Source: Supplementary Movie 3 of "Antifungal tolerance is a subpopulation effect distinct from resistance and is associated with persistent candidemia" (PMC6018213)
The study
The authors measure how clinical isolates of the yeast Candida albicans respond to antifungal drugs, mainly fluconazole (FLC), using disk diffusion, liquid broth, colony and microscopy assays. They compare the minimal inhibitory concentration (MIC) with how much growth occurs above it.

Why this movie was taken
It belongs to a microcolony assay, one of four movies of different strains under the same treatment. This one shows strain P78. Log-phase cells were put in liquid casitone medium with 10 µg/ml FLC, about 20-fold above their MIC, in concanvalin A-coated glass-bottomed wells at 30 °C. It is a single panel of greyscale transmitted-light images (10x objective), with no fluorescent marker. The methods give one image per hour for 48 h, but the file has only about 31 distinct frames, so the span shown is unsure. No clock or scale bar is visible in the two frames seen. No untreated control is shown.

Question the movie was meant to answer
What do individual cells and their descendants do over time in this drug concentration, and do they all behave alike?

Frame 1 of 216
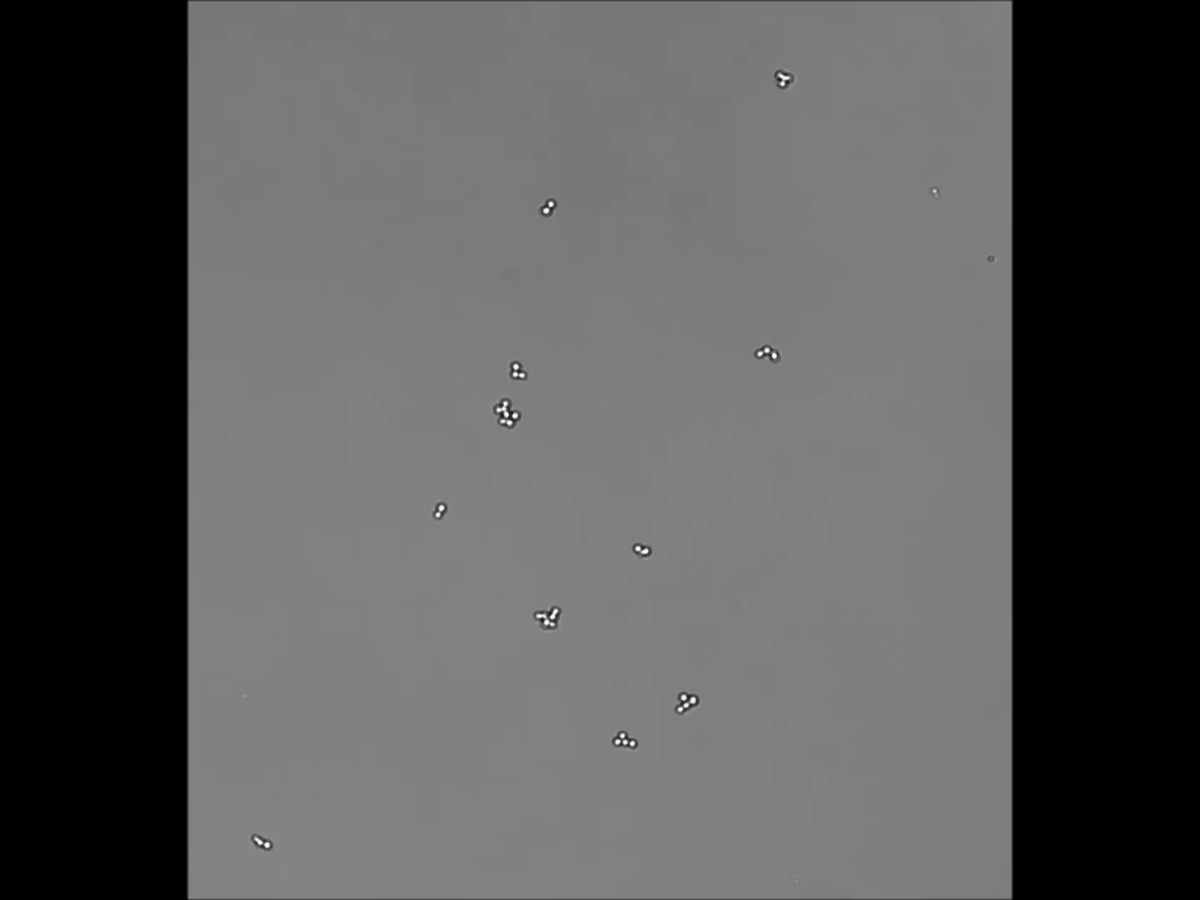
Each small group here is a founder family of *Candida albicans* in the budding yeast form, held to the concanavalin A-coated glass so that its descendants should pile up beside it as a microcolony. A mother cell grows a bud, fills it with a nucleus and organelles, then lays down a septum; daughters often stay attached for a while. That growth needs new membrane rich in ergosterol. Fluconazole inhibits Erg11, the lanosterol demethylase, so ergosterol runs down and abnormal sterols accumulate. In *Candida* this is known mostly to slow or stop growth rather than kill quickly, and existing sterol can be diluted over a few divisions before arrest. Some strains contain a subpopulation that keeps growing slowly above the MIC, so the test is whether these families stop together or diverge.

At the start, about eleven families carry roughly two to seven rounded or oval cells and buds each, consistent with log-phase budding. None shows a hyphal filament, and the cells look bright and intact, though transmitted light alone cannot prove viability. No drug effect can be read yet. Because the families start at unequal sizes, later differences must be judged against each one's own starting point.

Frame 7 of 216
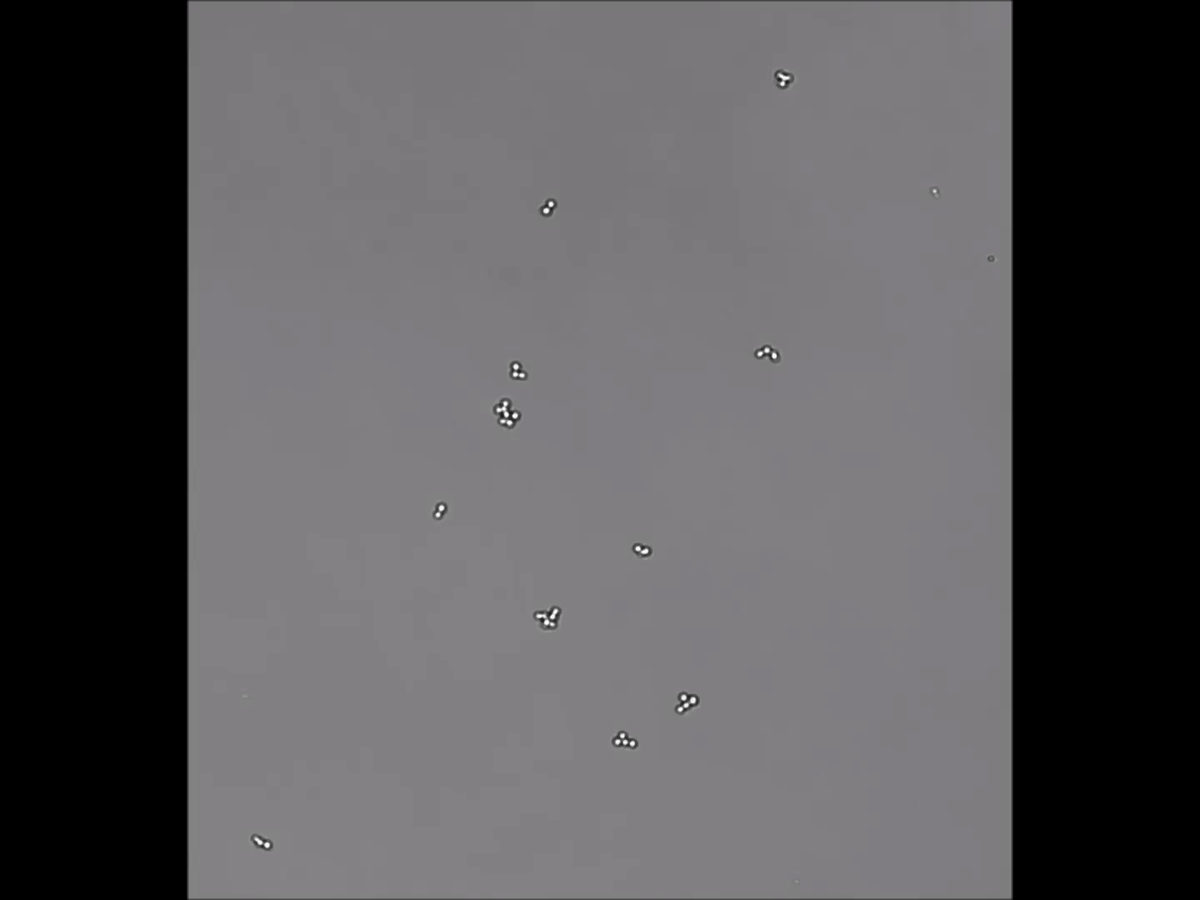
The founder families have not visibly changed: every group keeps the same cells, the same buds and the same contacts with its neighbours, and no cell has swelled, lysed, elongated or detached. This cannot be read as early fluconazole arrest. The file holds only 24 distinct images across 216 frames, each shown nine times, so these two frames are the same time point. *Candida albicans* in time-lapse without drug took about two and a half hours per budding cycle in one study (PMC3958355) and can be faster, so a real imaging step of an hour or more should show at least larger buds in a family that is still growing. The starting sizes therefore still stand as the baseline, and whether the families stop together or diverge remains untested.

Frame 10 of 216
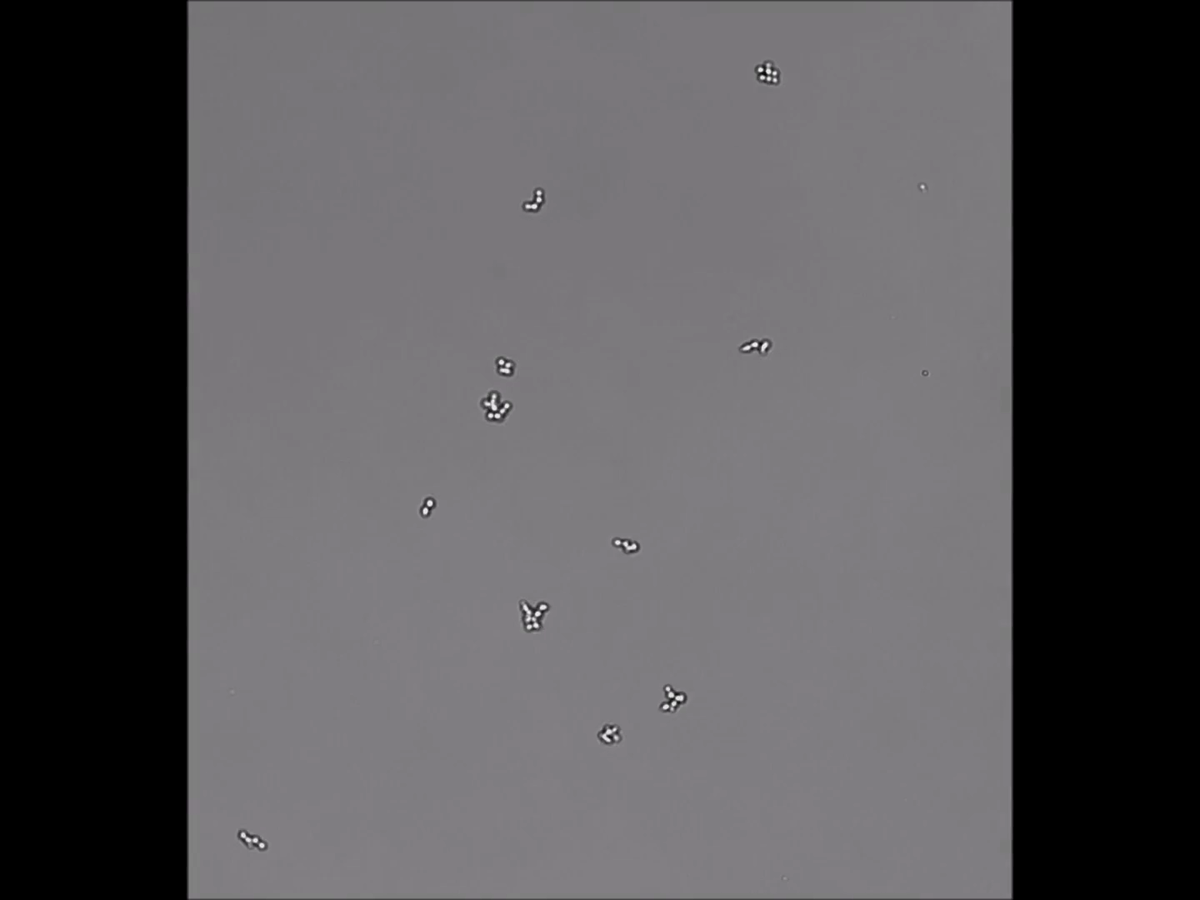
Most families are still budding, so the cells are making membrane and completing growth despite fluconazole at about 20-fold above their MIC. The family nearest the top goes from three or four cells and buds to about seven, a pair below it becomes four, and several others gain one or two buds. Across all eleven families the visible bodies rise by roughly half, from about 38 to about 56, so the average cell has not yet completed a full division. The gain appears all at once, because the preceding frames repeated a single time point.

This fits cells living on ergosterol made before exposure, or budding before sterol loss matters; it does not show tolerance. In other work, *C. albicans* lost its ergosterol enrichment at growth sites after two to three hours in high fluconazole, yet budded at the untreated rate (PMC10746211). The new cells stay attached and jostle their neighbours, so some chains fold into compact clusters.

The families are not in step: one pair remains two cells, slightly enlarged, with no clear new bud. It may simply be earlier in its cell cycle, or slower to grow; a single step cannot separate these from drug-induced delay.

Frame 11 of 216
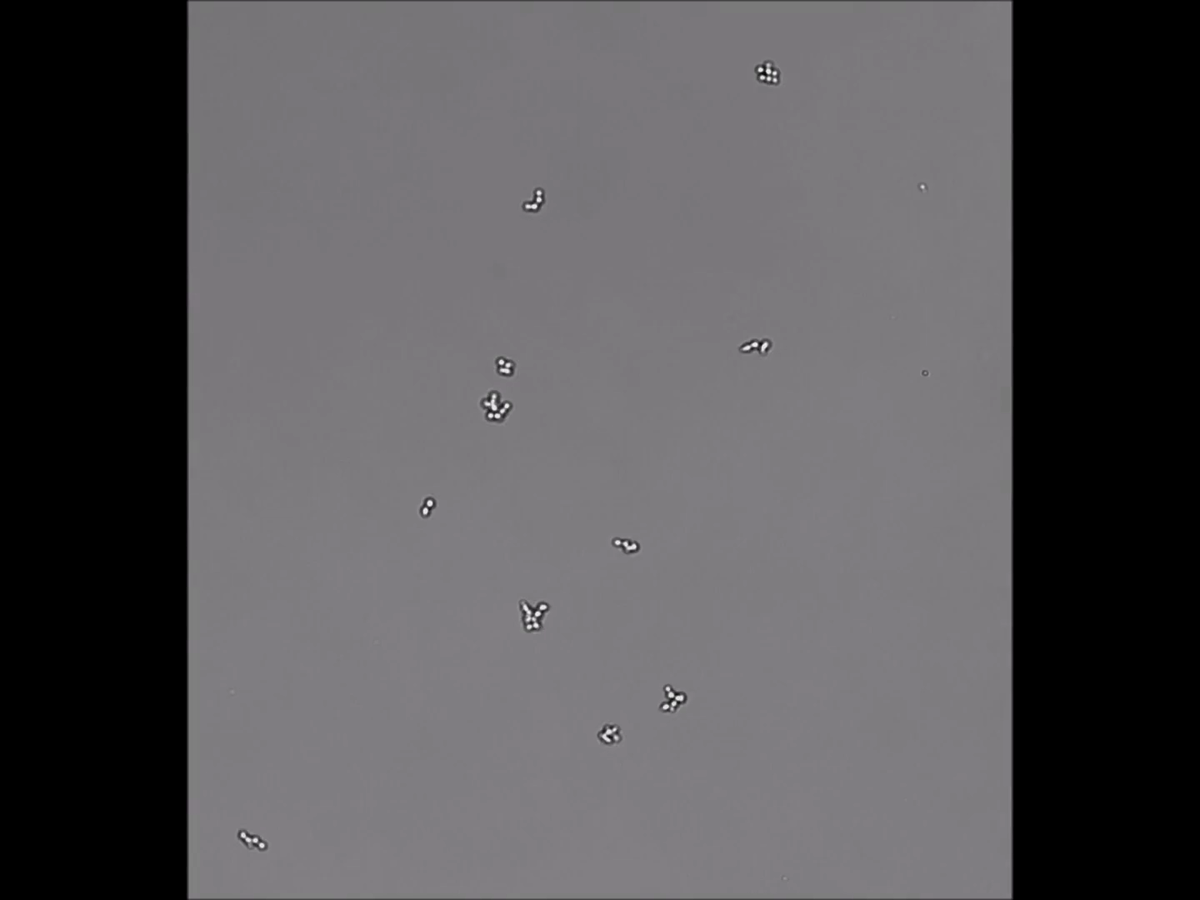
The families have not visibly changed: each keeps the same cells, buds and contacts, and the lagging pair is still two cells. These frames are most likely the same time point shown twice, so the stillness says nothing about whether fluconazole has begun to limit membrane synthesis, and the pair has had no further chance to bud. The evidence remains a single step of growth, which ergosterol made before exposure could have supported. The next real step will be more telling, because cells that cannot replace ergosterol should slow as each round of budding dilutes it.

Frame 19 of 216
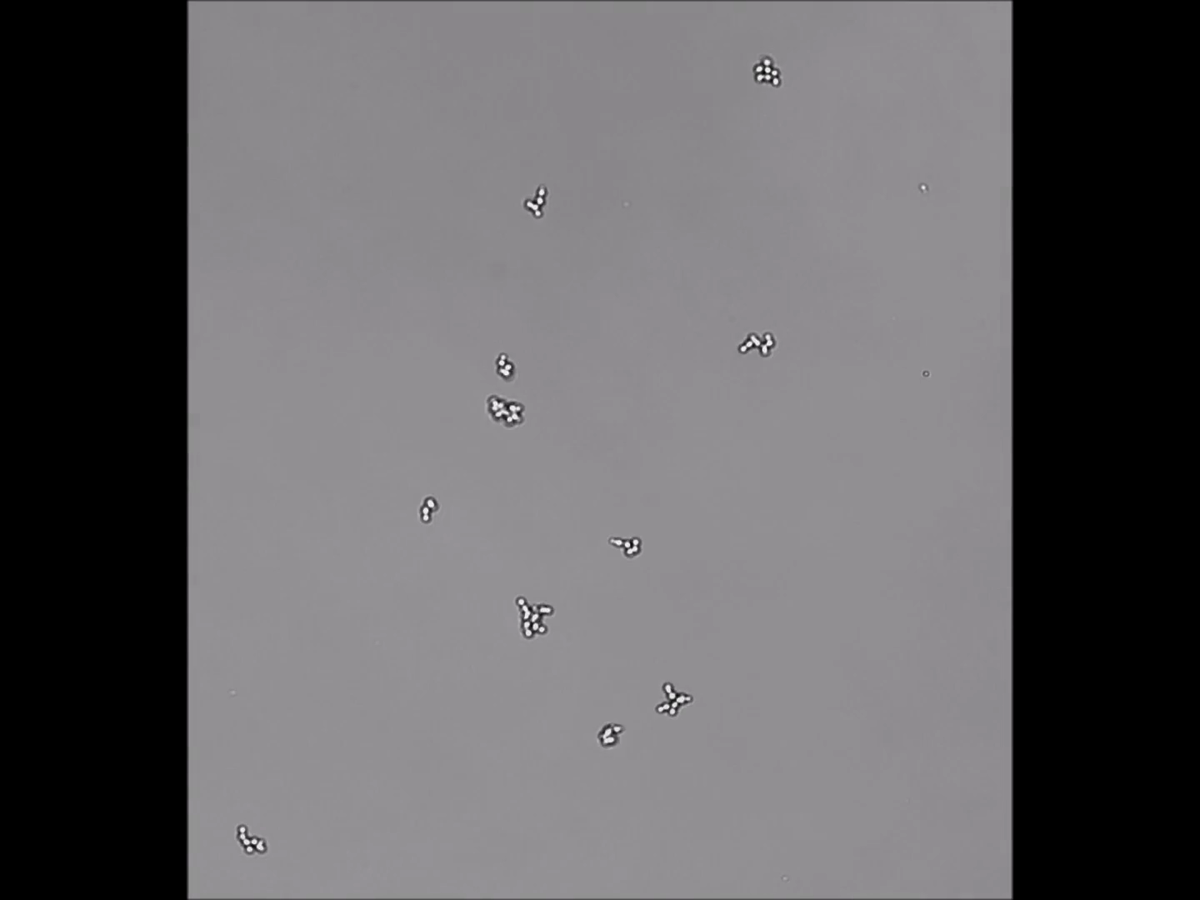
Budding continues in nearly every family, and the population has not slowed yet: the ground covered by all families rises by about 39% in this step, against about 34% in the one before. The lagging pair has put out a bud and now shows three bodies, so it was late rather than arrested, which favours the cell-cycle explanation. The compact family of four gains about one bud and its larger neighbour goes from about eight to a dozen, folding into a tighter mass as attached daughters push on one another. The topmost family, which about doubled before, gains perhaps one, while the families at the right and lower left now make most of their gain.

The families are therefore budding at different moments, as an unsynchronised log-phase culture would. If ergosterol is already being diluted behind blocked Erg11, it has not yet limited bud formation across the field. Buds hidden within clusters keep individual counts uncertain. No cell visibly lyses or forms a filament, and no family has clearly stopped or pulled ahead.

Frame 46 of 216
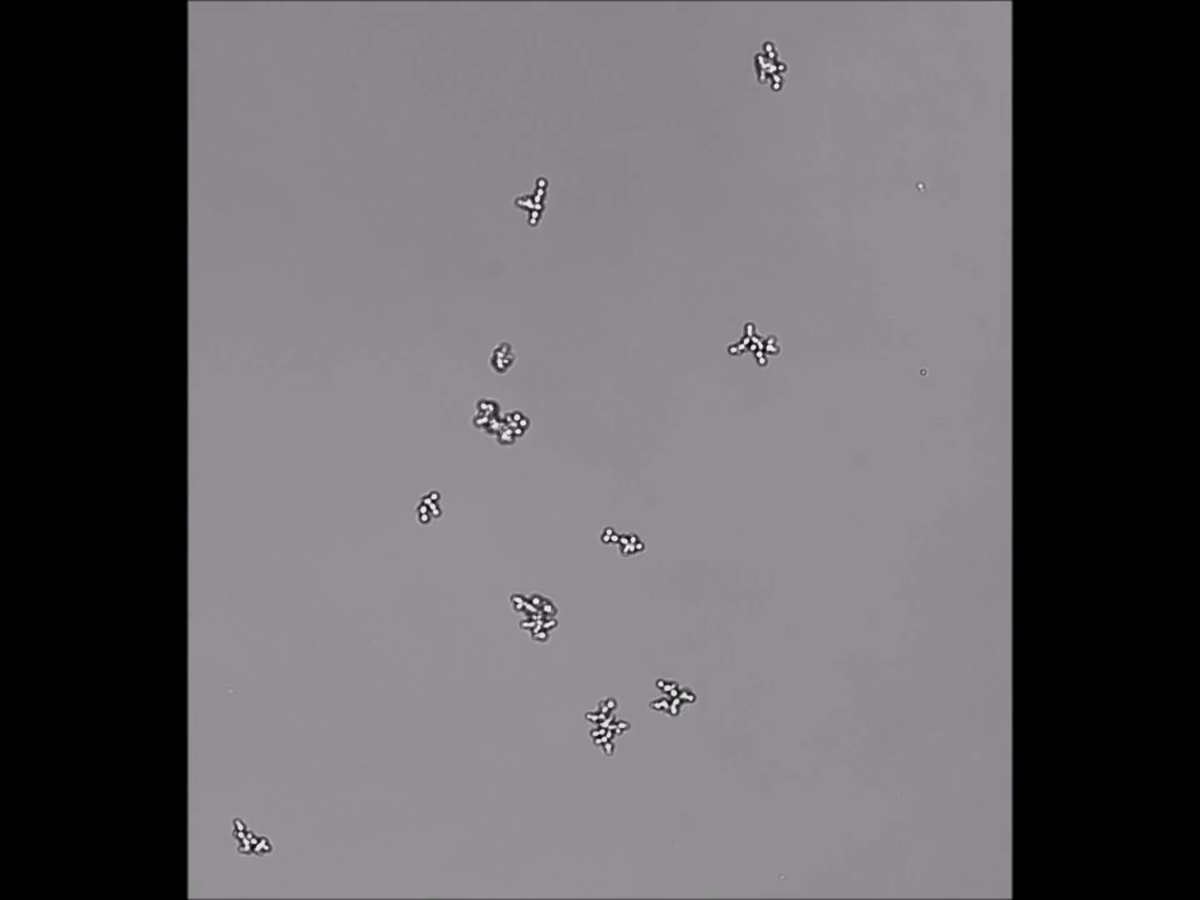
Budding persists in every family, but now it is slowing: over three imaging steps the ground they cover rises by about 29%, then 20%, then 11%. Most families gain between about half and three-quarters again; the topmost goes from about eight bodies to ten or eleven, and the chain below it from five to about eight. This decline is the first sign of drug action here, and probably reflects ergosterol dilution with Erg11 blocked, or a build-up of abnormal sterols. It remains provisional without an untreated control or a certain time step.

Families differ. The lower cluster beside the X-shaped family spreads from five or six distinguishable bodies to perhaps fifteen, while its neighbour gains only two or three. Part of that is stacked cells unfolding onto the glass, because the cluster was heaped and poorly focused before it opened. The former lagging pair reaches about six, so a late start did not predict arrest. No cell visibly lyses and no clear filament forms.

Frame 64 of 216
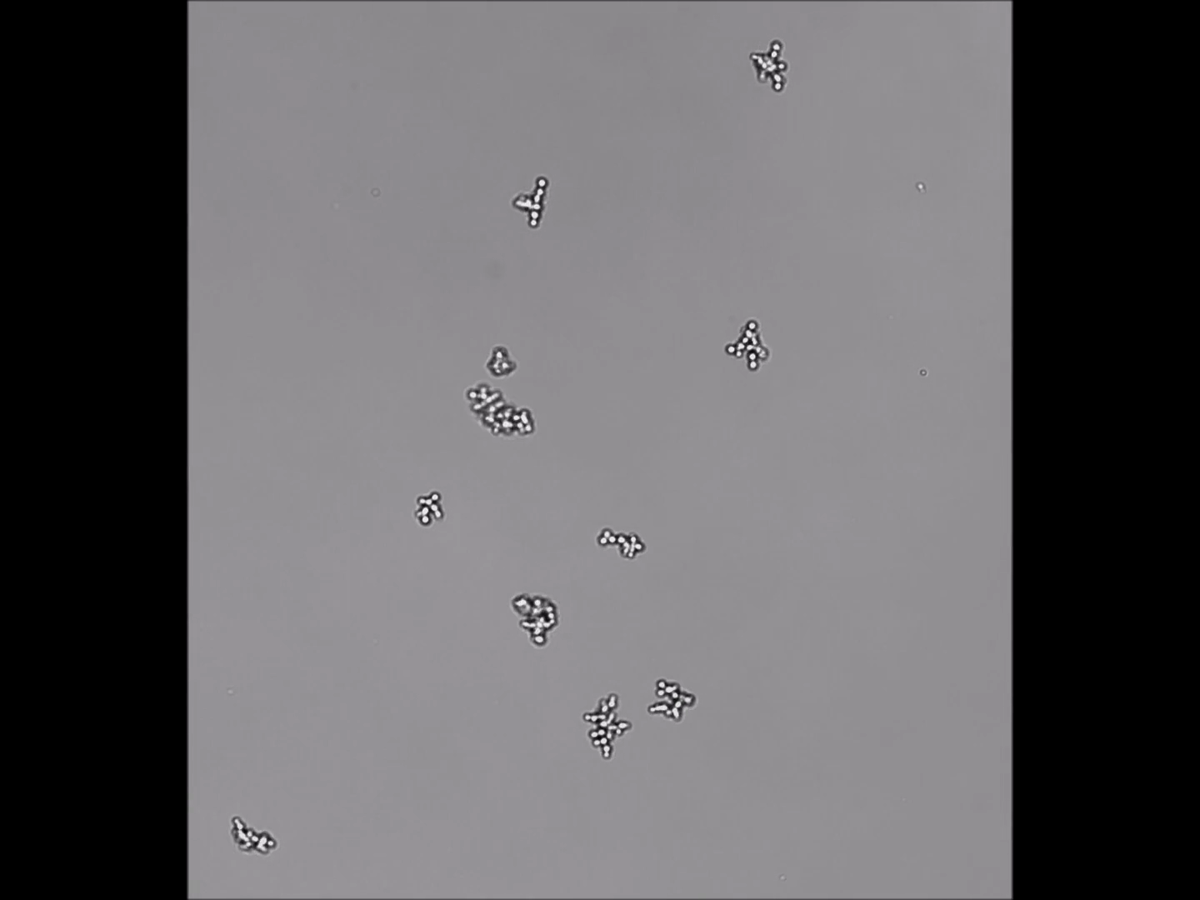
Budding has slowed further in most families but has not stopped: over two imaging steps the ground they cover rises by only about 7 to 8% per step. The topmost family and the chain below it gain at most one or two bodies each, and the former lagging family goes from about six to eight. This fits membrane growth increasingly limited by ergosterol as Erg11 stays blocked, though crowding hides some buds and there is still no untreated control.

The large curved cluster below the compact family gains most: its gap fills, its outline lengthens and it covers about a third more ground. Some cells there probably still make or retain enough usable sterol to divide, but spreading onto the glass adds to the change. The cluster beside the X-shaped family and the X-shaped family itself each widen by a little under a fifth, so after its unfolding that cluster is growing no faster than its neighbour.

The family at the right folds its arms inward with little net gain, as attached cells shift. No cell visibly lyses.

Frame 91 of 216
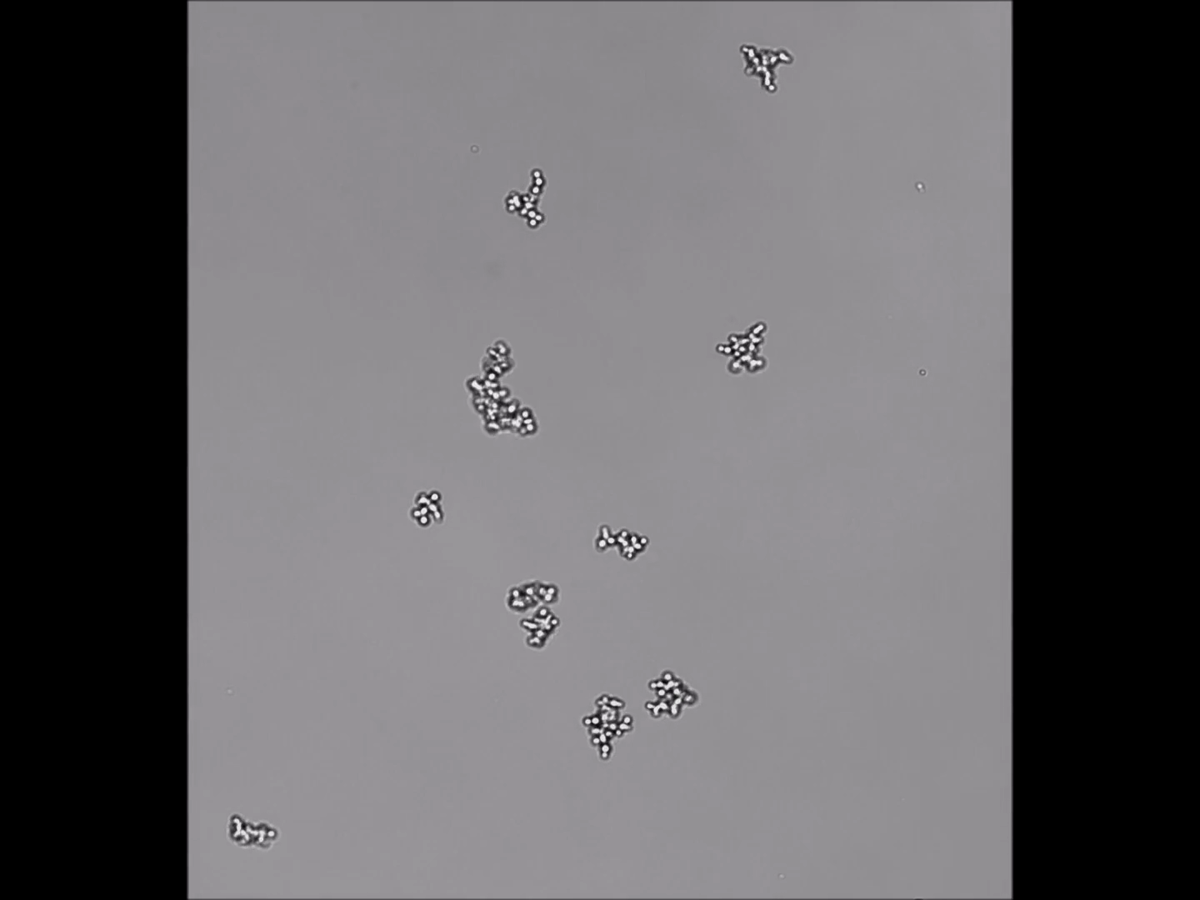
The slowing has levelled off: *C. albicans* cells in this strain keep completing divisions under fluconazole, and the ground the families cover rises by about 8% per step over three imaging steps, much as before. The cluster beside the X-shaped family broadens by about a fifth while holding roughly seventeen to twenty visible bodies, no faster than its neighbour. The small family below the large curved cluster, the one that began as the lagging pair, adds about one body but also widens by about a fifth, as the topmost family does. It is slow, not arrested.

The isolated family at the lower left changes least. Differences in residual ergosterol, or in tolerance of the abnormal sterols, could explain small differences like these, but so could stacking that hides cells.

The curved cluster has grown up against the compact family, so these two lineages can no longer be counted separately with confidence. Another crowded family opens into two groups, probably as budding pushes weakly attached cells apart; much of that change is rearrangement, not growth. No cell visibly lyses or forms a clear filament.

